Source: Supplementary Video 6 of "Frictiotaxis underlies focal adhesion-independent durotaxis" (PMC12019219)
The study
The authors place Walker 256 carcinosarcoma cells, a non-adherent subline that moves without focal adhesions, in agarose microchannels (about 10 × 10 µm) on PLL-g-PEG-coated glass. Agarose concentration sets the wall stiffness, which is either uniform or graded along the channel. They test whether and how such cells respond to stiffness.

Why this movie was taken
To follow myosin in live cells in the two kinds of channel. Cells express myosin light chain-GFP (shown in grey, brighter means more signal). Two panels: top, "Gradient" (stiffness gradient); bottom, "Uniform" (uniform stiffness). Channel walls are not marked, and the frames do not say which end is stiffer. Images are single planes by fluorescence microscopy. Each panel has its own clock: top 0 to 1185 s, bottom 0 to 790 s, so the same frame is not the same elapsed time in both (roughly 15 s and 10 s per step, inferred from the clocks). Scale bar 10 µm.

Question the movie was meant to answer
Where is myosin within the cell over time in each channel, and how does its distribution relate to the cell's movement?

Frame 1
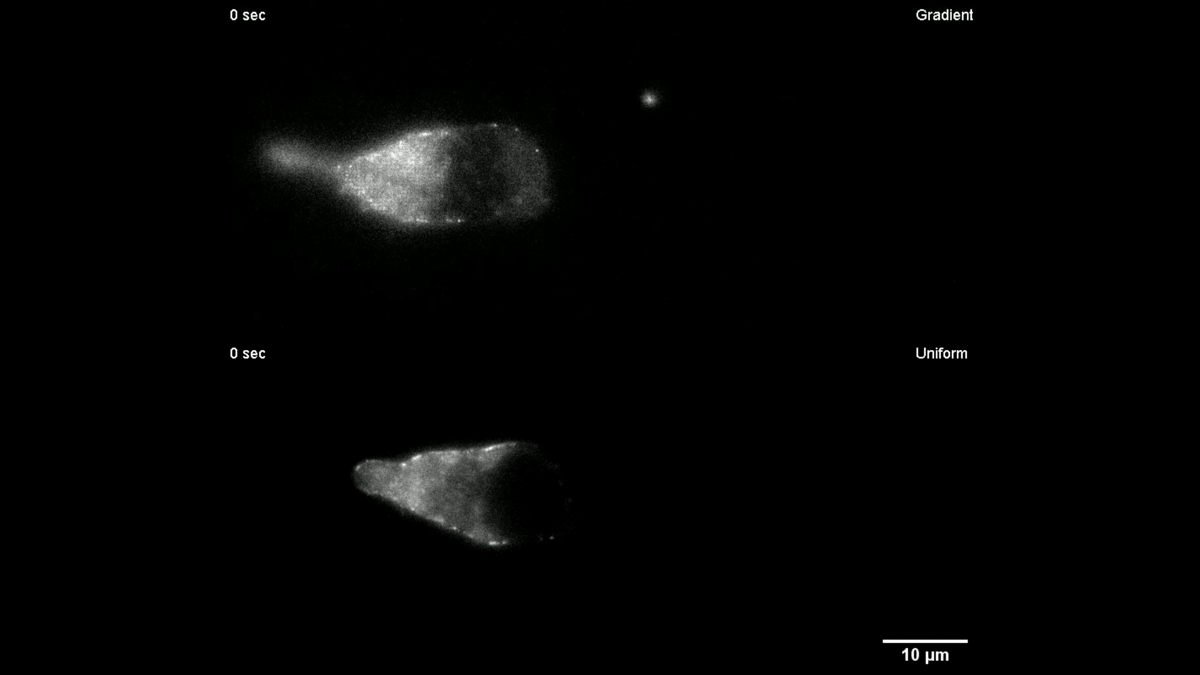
Walker 256 cells of this subline move without gripping their surroundings through focal adhesions. In earlier work on these cells in confinement, myosin II contracted the actin cortex and drove it rearward along the cell sides, and non-specific friction with the channel walls turned that flow into forward motion. The front typically advances as blebs, where pressure pushes out membrane that has little myosin beneath it. Myosin light chain-GFP reports where the motor is, though not directly how active it is. The experiment asks whether wall stiffness, graded or uniform, alters this placement and with it the direction of travel.

Both cells are already polarised. Each holds most of its myosin in a tapered end, while the broad, rounded end is poor in it, so the tapered end is probably the rear; no movement has been seen yet. Bright cortical streaks and puncta line the flanks, probably clusters of myosin filaments in the cortex. In the gradient cell, a dim zone, probably the nucleus excluding myosin, separates the rich cytoplasm from a weaker pool at the blunt end, and a blurred tail trails out of focus. The uniform cell's blunt end shows only a few cortical puncta; because the dimmest signal is clipped to black here, a nucleus, a bleb or merely dilute cytoplasm could explain this.

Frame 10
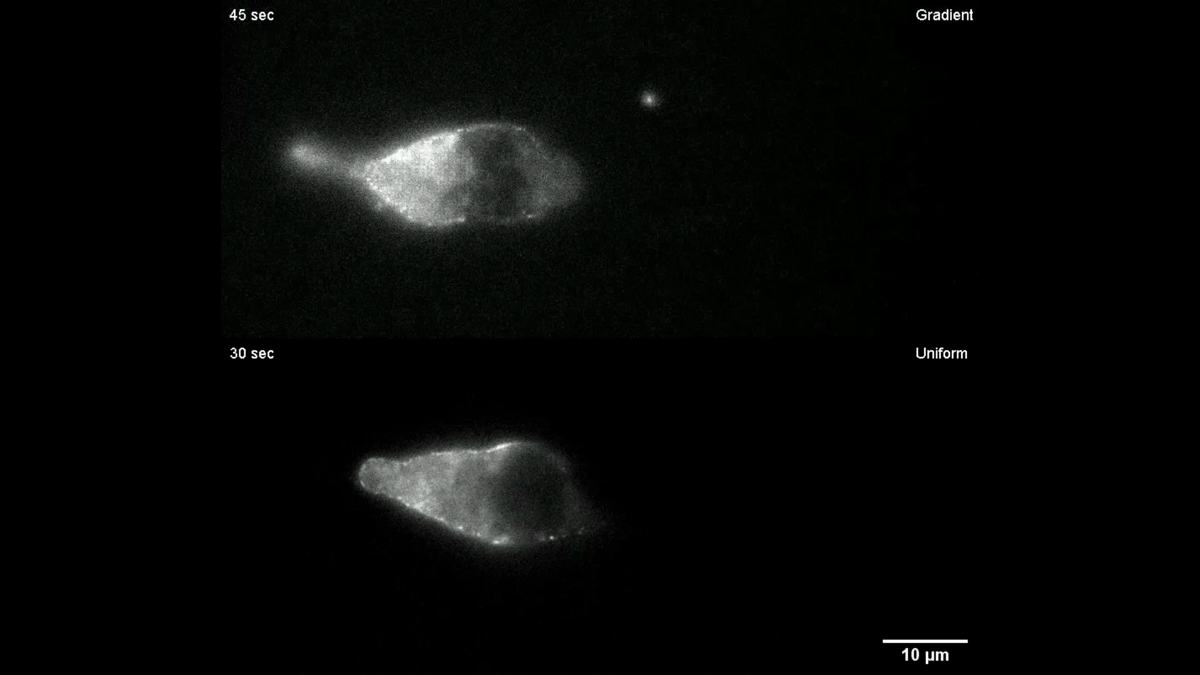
The gradient cell is now moving, with its myosin-rich tapered end trailing, which confirms that end as the rear. Its front moves first: within 15 s the blunt end pushes out a narrower, smooth bulge with few cortical puncta, probably a bleb, about 3 µm long. The rear and tail follow over 30 s, gaining only about 2 µm, so the cell lengthens before movement nearly stops. Rear contraction probably helps drive the body forward. The forward edge of the lower-flank myosin streak stays nearly still as the cell passes, as expected if wall friction holds a rearward-flowing cortex, though individual clusters cannot be traced securely.

The uniform cell's rear moves less than 1 µm in 30 s. A faint protrusion comes into view at one corner of its front, and cytoplasm now outlines a rounded dark zone, favouring a nucleus over an empty bleb. Dim signal was clipped at the start and is only now being displayed, so neither growth of the protrusion nor myosin recruitment can be claimed from this rise. One cell per condition cannot attribute the speed difference to stiffness.

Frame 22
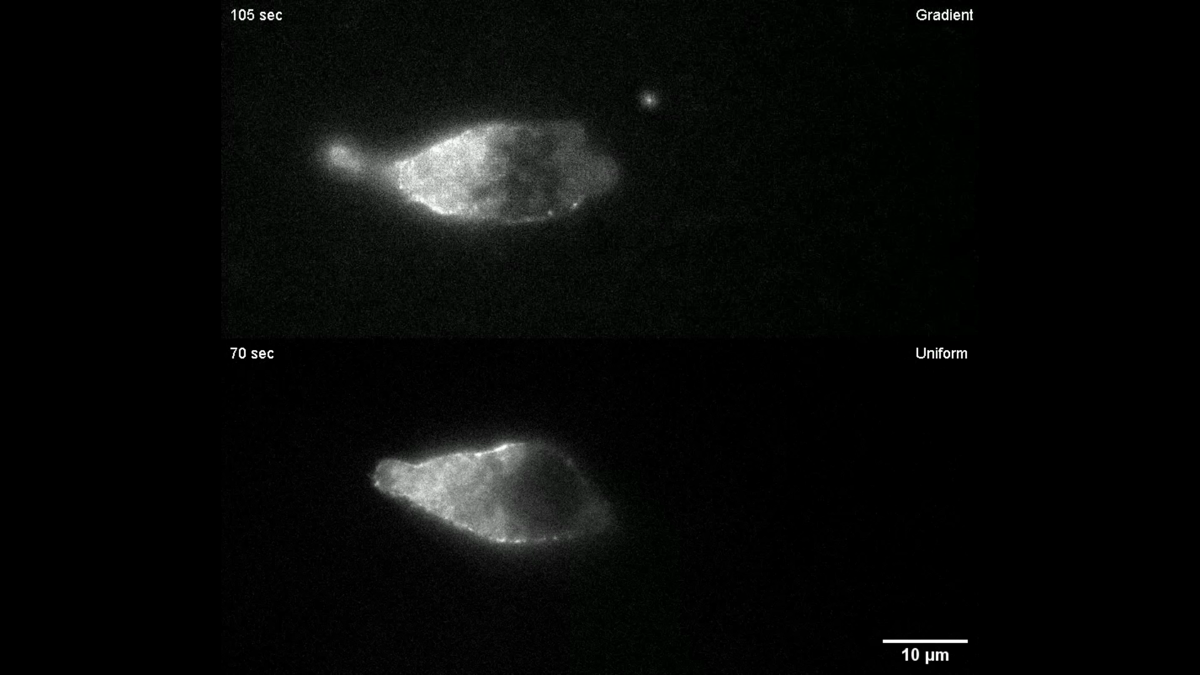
The gradient cell's rear and front now advance out of step. From 45 to 90 s the myosin-rich rear and tail keep moving forward while the leading edge stays almost in place; the shoulders beside the old bulge fill with smooth, myosin-poor lobes, making the front broad and square. By 105 s a narrower bulge has pushed out 3–4 µm from its middle. Rear contraction probably forces cytoplasm forward, inflating the front until weakly supported membrane gives way as a new bleb, so the earlier front-first order is not a fixed rule. A bright cortical punctum at the lower front corner, visible from 75 s, barely moves along the channel while the cell passes it, strengthening the case for a cortex held by wall friction.

The uniform cell creeps about 1.5 µm in 40 s, its corner protrusion filling into a wedge. Its upper-flank myosin streak likewise stays put as the rear and dark zone advance, so this behaviour is not specific to the gradient. Both cells keep myosin concentrated toward the rear.

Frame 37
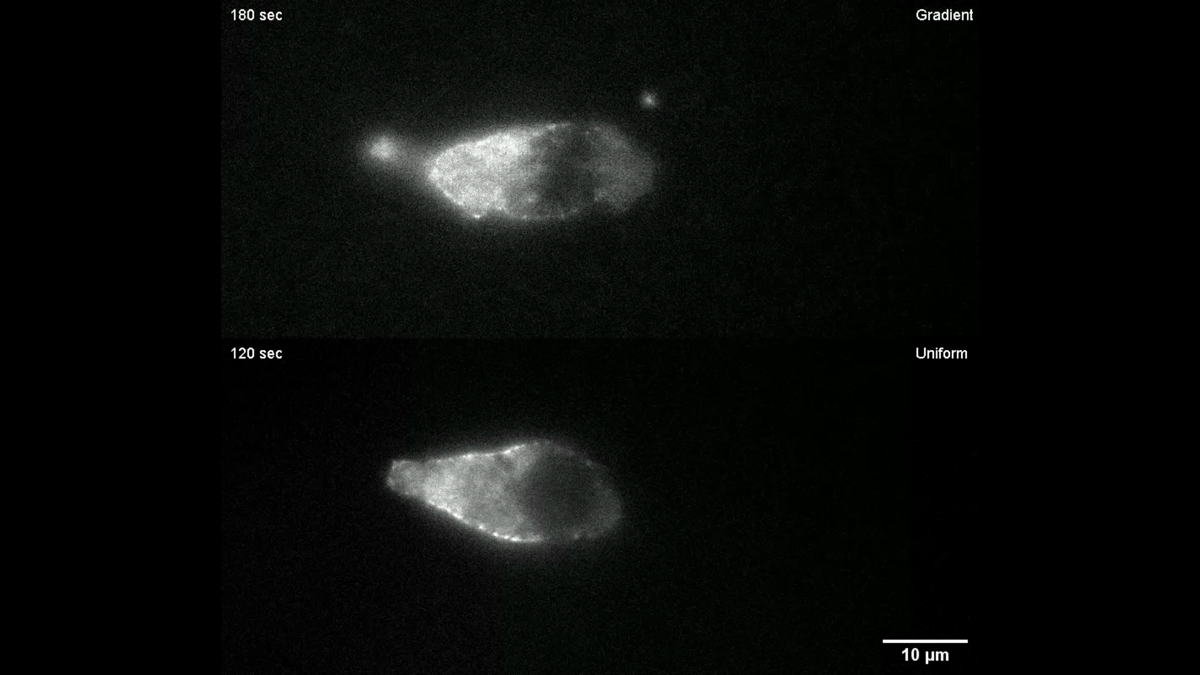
The gradient cell runs through the front cycle again. The old bulge merges into a broad front by 120 s, and the leading edge then almost stalls while the myosin-rich rear and tail creep on. Between 150 and 165 s a smooth, myosin-poor bulge pushes out about 3 µm, and by 180 s its flanks are filling. Rear contraction probably supplies the pressure. The once-smooth upper front shoulder gains myosin puncta, as expected if a contractile cortex rebuilds under expanded membrane. These puncta and the lower-flank one barely move along the channel until 165 s while the cell advances about 4 µm, so they fall back relative to the cell, further supporting the friction model. A small bulge also forms on the lower rear flank, so pressure release is not confined to the front.

The uniform cell's rear gains about 1.5 µm in 50 s and its front only about 1 µm, its wedge rounding into a smooth dome. Both cells keep myosin concentrated rearward, so this polarity alone does not explain their different speeds.

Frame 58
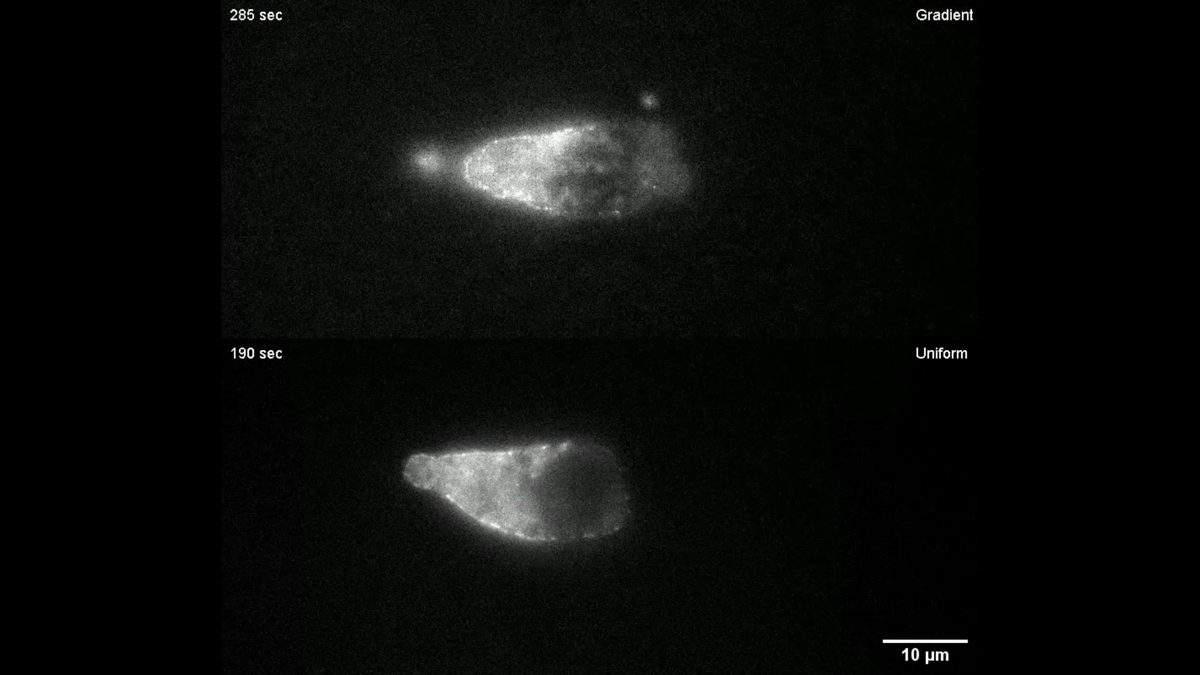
The gradient cell moves in two bursts separated by pauses. It almost stalls until 210 s; then the myosin-rich rear advances about 1 µm while the front stays put. Between 225 and 240 s, a smooth, myosin-poor lobe pushes out about 2 µm at the upper front corner as the rear keeps advancing. Both ends pause until 270 s, then move together, with a new lobe at the lower corner. This order supports rear contraction building pressure that weakly supported membrane releases. A punctum now lies inside the lower lobe near the old edge, perhaps cortex left behind as membrane detached. The lower rear bulge has flattened beneath a continuous myosin-bearing cortex.

The uniform cell creeps without bursts: its rear gains about 2 µm in 70 s and its front 1 µm, shortening the cell slightly. Its upper-flank myosin now reaches about 4 µm further forward, more than the cell itself has moved, so new clusters have assembled ahead of the old ones or myosin has been carried forward.

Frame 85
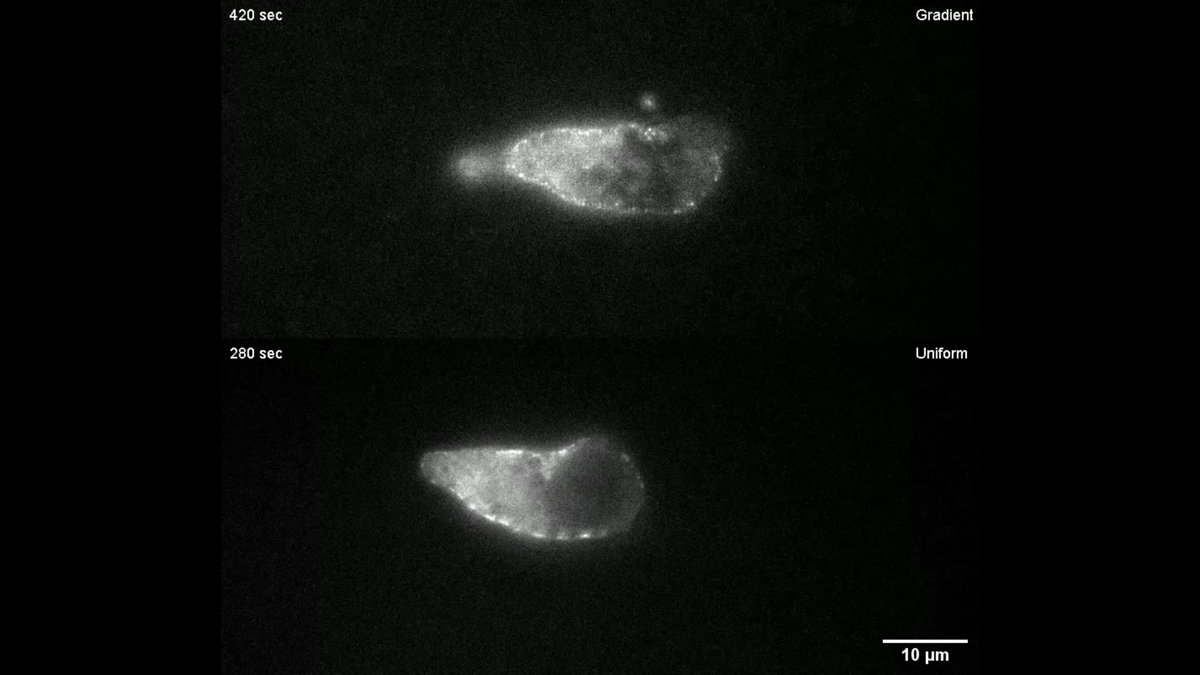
The gradient cell rebuilds a myosin-bearing cortex beneath its newly expanded front. From 300 to 330 s a smooth, myosin-poor bulge, probably a bleb, carries the front forward about 2.5 µm, with the rear following by 1.5–2 µm. Both ends pause until 345 s; then the rear resumes while the bulge's shoulders fill. From 375 s puncta line the lower front edge, and by 420 s they cover much of it, leaving a smooth lobe at the upper corner. Upper-flank puncta stay fixed along the channel but shift slightly inward and gain neighbours, consistent with old cortex held back while membrane swells outside it. The front slows as its lining returns, gaining only about 0.5 µm in the last 30 s, as expected if rebuilt cortex holds membrane back; the rear slows too, so falling pressure is an alternative.

The uniform cell still creeps, each end gaining nearly 2 µm in 90 s. Its myosin-rich upper flank dents inward behind the dark zone, probably through local contraction against a stiff nucleus, though a constricted bleb base remains possible. Its knob-like rear end merges into the taper.

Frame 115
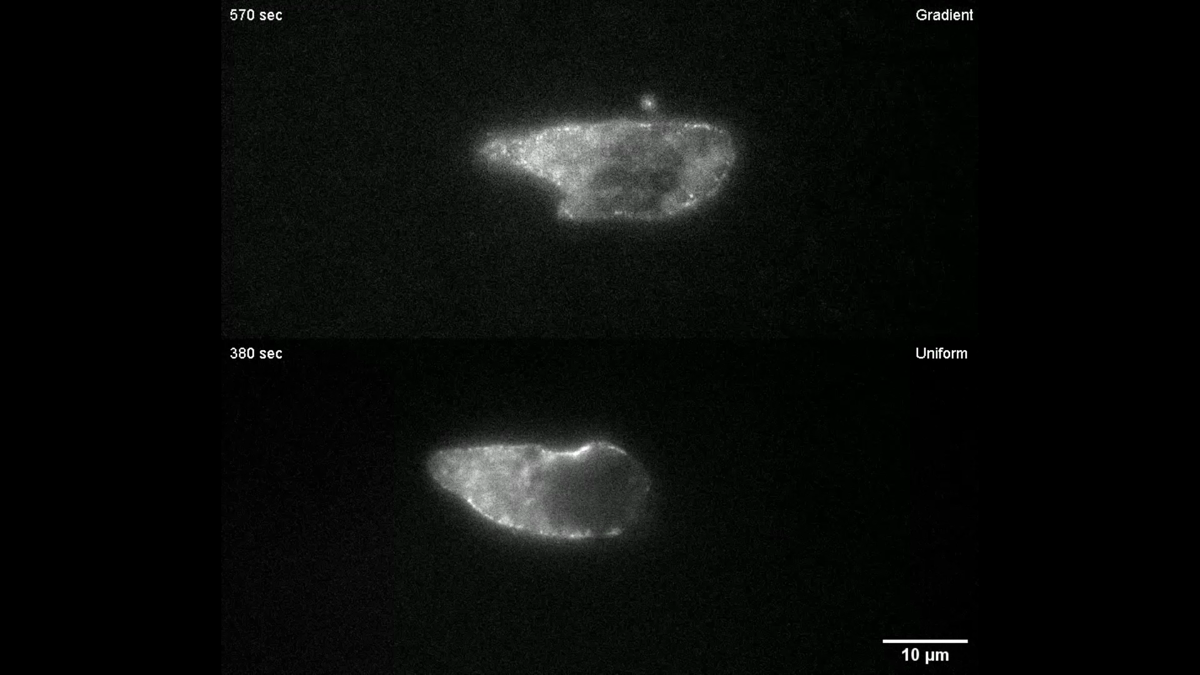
The gradient cell now pulls in its tail while its front nearly stalls. In 150 s the tail gains about 3 µm and merges into the tapered rear, but the leading edge gains only about 1 µm. Myosin puncta first appear along the upper-front lobe by 465 s and line most of the front by 495–540 s; the inward fold of old cortex beneath has gone by 570 s. A rebuilt cortex may therefore resist further blebbing, extending the slowdown that began as puncta returned. From 495 s the lower rear flank steps outward and by 540 s swells into a square shoulder, probably because pressure escapes there, though retention at the wall could contribute. Cytoplasmic signal also rises ahead of the probable nucleus, weakening the rearward bias.

The uniform cell slows further, each end gaining about 0.7 µm in 100 s. Its myosin concentrates along the upper dent and spreads forward over the dark zone as the dent becomes shallower and shifts forward. Its very front stays myosin-poor, so a weakly lined front alone does not ensure fast movement.

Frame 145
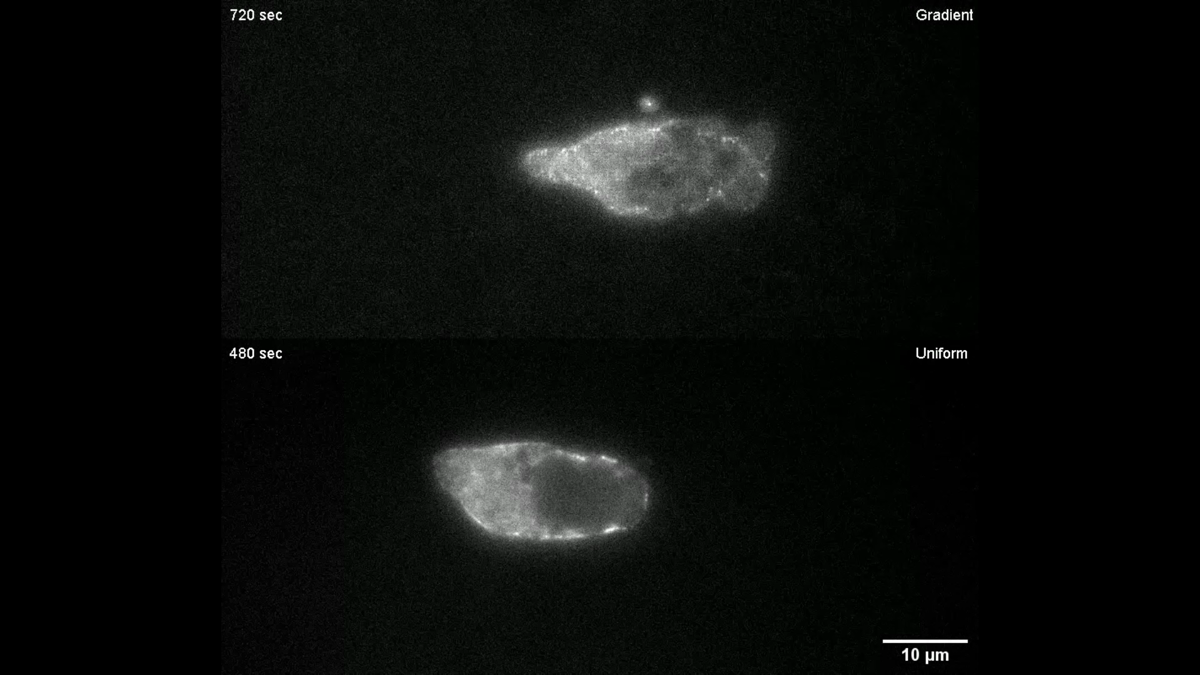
The gradient cell escapes its stalled, myosin-lined front by blebbing. At 585 s a smooth, dim protrusion emerges from the lower front corner; by 615 s it spans much of the front, carrying it about 3 µm forward. The old puncta remain inside as an arc that retreats about 2 µm by 645 s, as expected if membrane detaches and the freed cortex contracts, although cortical rupture could contribute. A second bulge adds about 1.5 µm by 660 s, then the front pauses. The arc fragments, and by 720 s its remnants flank the base of the front while puncta dot the new edge. The rear advances more steadily, nearly 5 µm, absorbing the square shoulder. A lined front therefore delays blebbing at most, rather than preventing it.

The uniform cell stalls: its rear gains about 0.5 µm and its front stays put while cortical myosin builds at the front. A short streak marks the upper front at 400–420 s and fades by 440 s; another marks the front centre at 480 s, when frontal cortical signal is about one and a half times its 380 s level. The dent flattens as flank myosin forms streaks on both sides of the probable nucleus, which lengthens along the channel to about one and a half times its width. Flank contraction probably squeezes it.

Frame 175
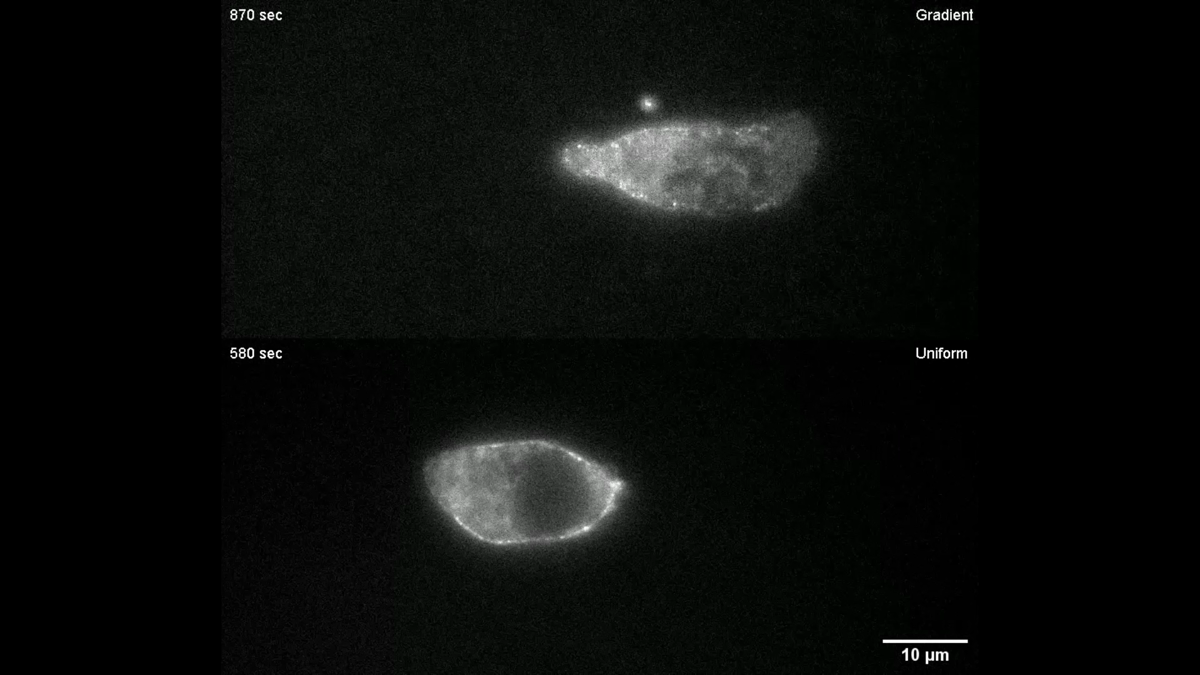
The uniform cell is reversing its direction, as myosin builds up in the cortex of its former front. By 510 s the streaks there have begun joining into a band, and by 580 s bright cortical myosin meets at a pointed tip. That end starts to draw in after about 500 s and has retracted about 3 µm; the probable nucleus rounds up again and shifts back at least as far, with cytoplasm appearing between it and the tip. From about 530 s the old rear has pushed out roughly 1 µm, rounded and with a weakly lined cortex. Contraction at the new rear probably drives cytoplasm into the old one. Most cytoplasmic myosin still lies in the end now leading, so cortical myosin predicts direction better here than the bulk pool. Front streaks appeared about 100 s before retraction, so they may have been the first sign of this switch.

The gradient cell keeps its direction, with each end gaining nearly 5 µm. Its front blebs out by 765 s, leaving old myosin-lined cortex as oblique bands inside that disperse by 795 s. It then pauses while the lower shoulder fills, and a smooth lobe advances it again after 840 s. One cell per condition cannot tie the reversal to uniform stiffness.

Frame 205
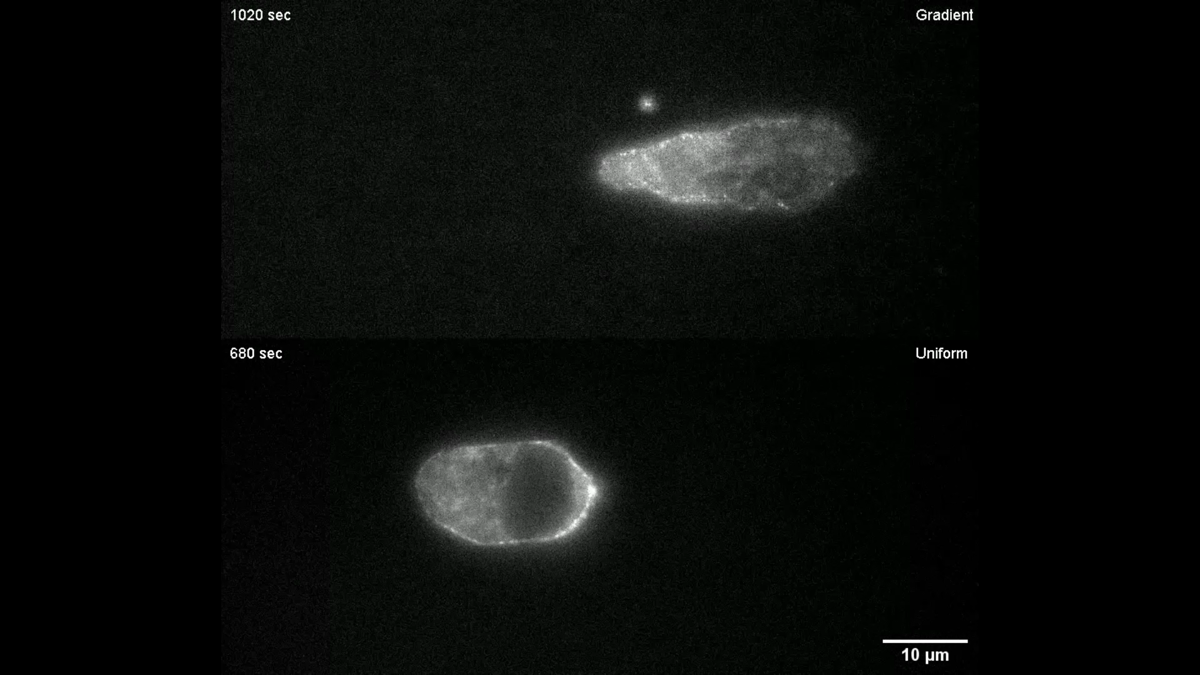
The uniform cell commits to its reversal, with retraction outpacing protrusion. Over 100 s its new rear draws in about 3 µm and the probable nucleus shifts with it, while the new front gains only about 1 µm, so the cell shortens. Cortical myosin thickens into a cup behind the nucleus with a bright focus at its tip. Rear contraction probably pushes cytoplasm forward, rounding the weakly lined front into a dome without distinct blebs. Cytoplasmic myosin stays mostly ahead of the nucleus, which leaves little cytoplasm behind it.

The gradient cell keeps its direction. Both ends stall until 915 s as puncta appear along the front. By 945 s a smooth lobe, probably a bleb, extends the lower front corner about 2 µm; after a pause, the front advances again by 990 s. The rear moves in these same two bursts, so no lead is resolvable. Puncta then dot the lower front edge, while cytoplasmic myosin is clearly richer behind the dim zone, so the weakened bias noted at 570 s was temporary.

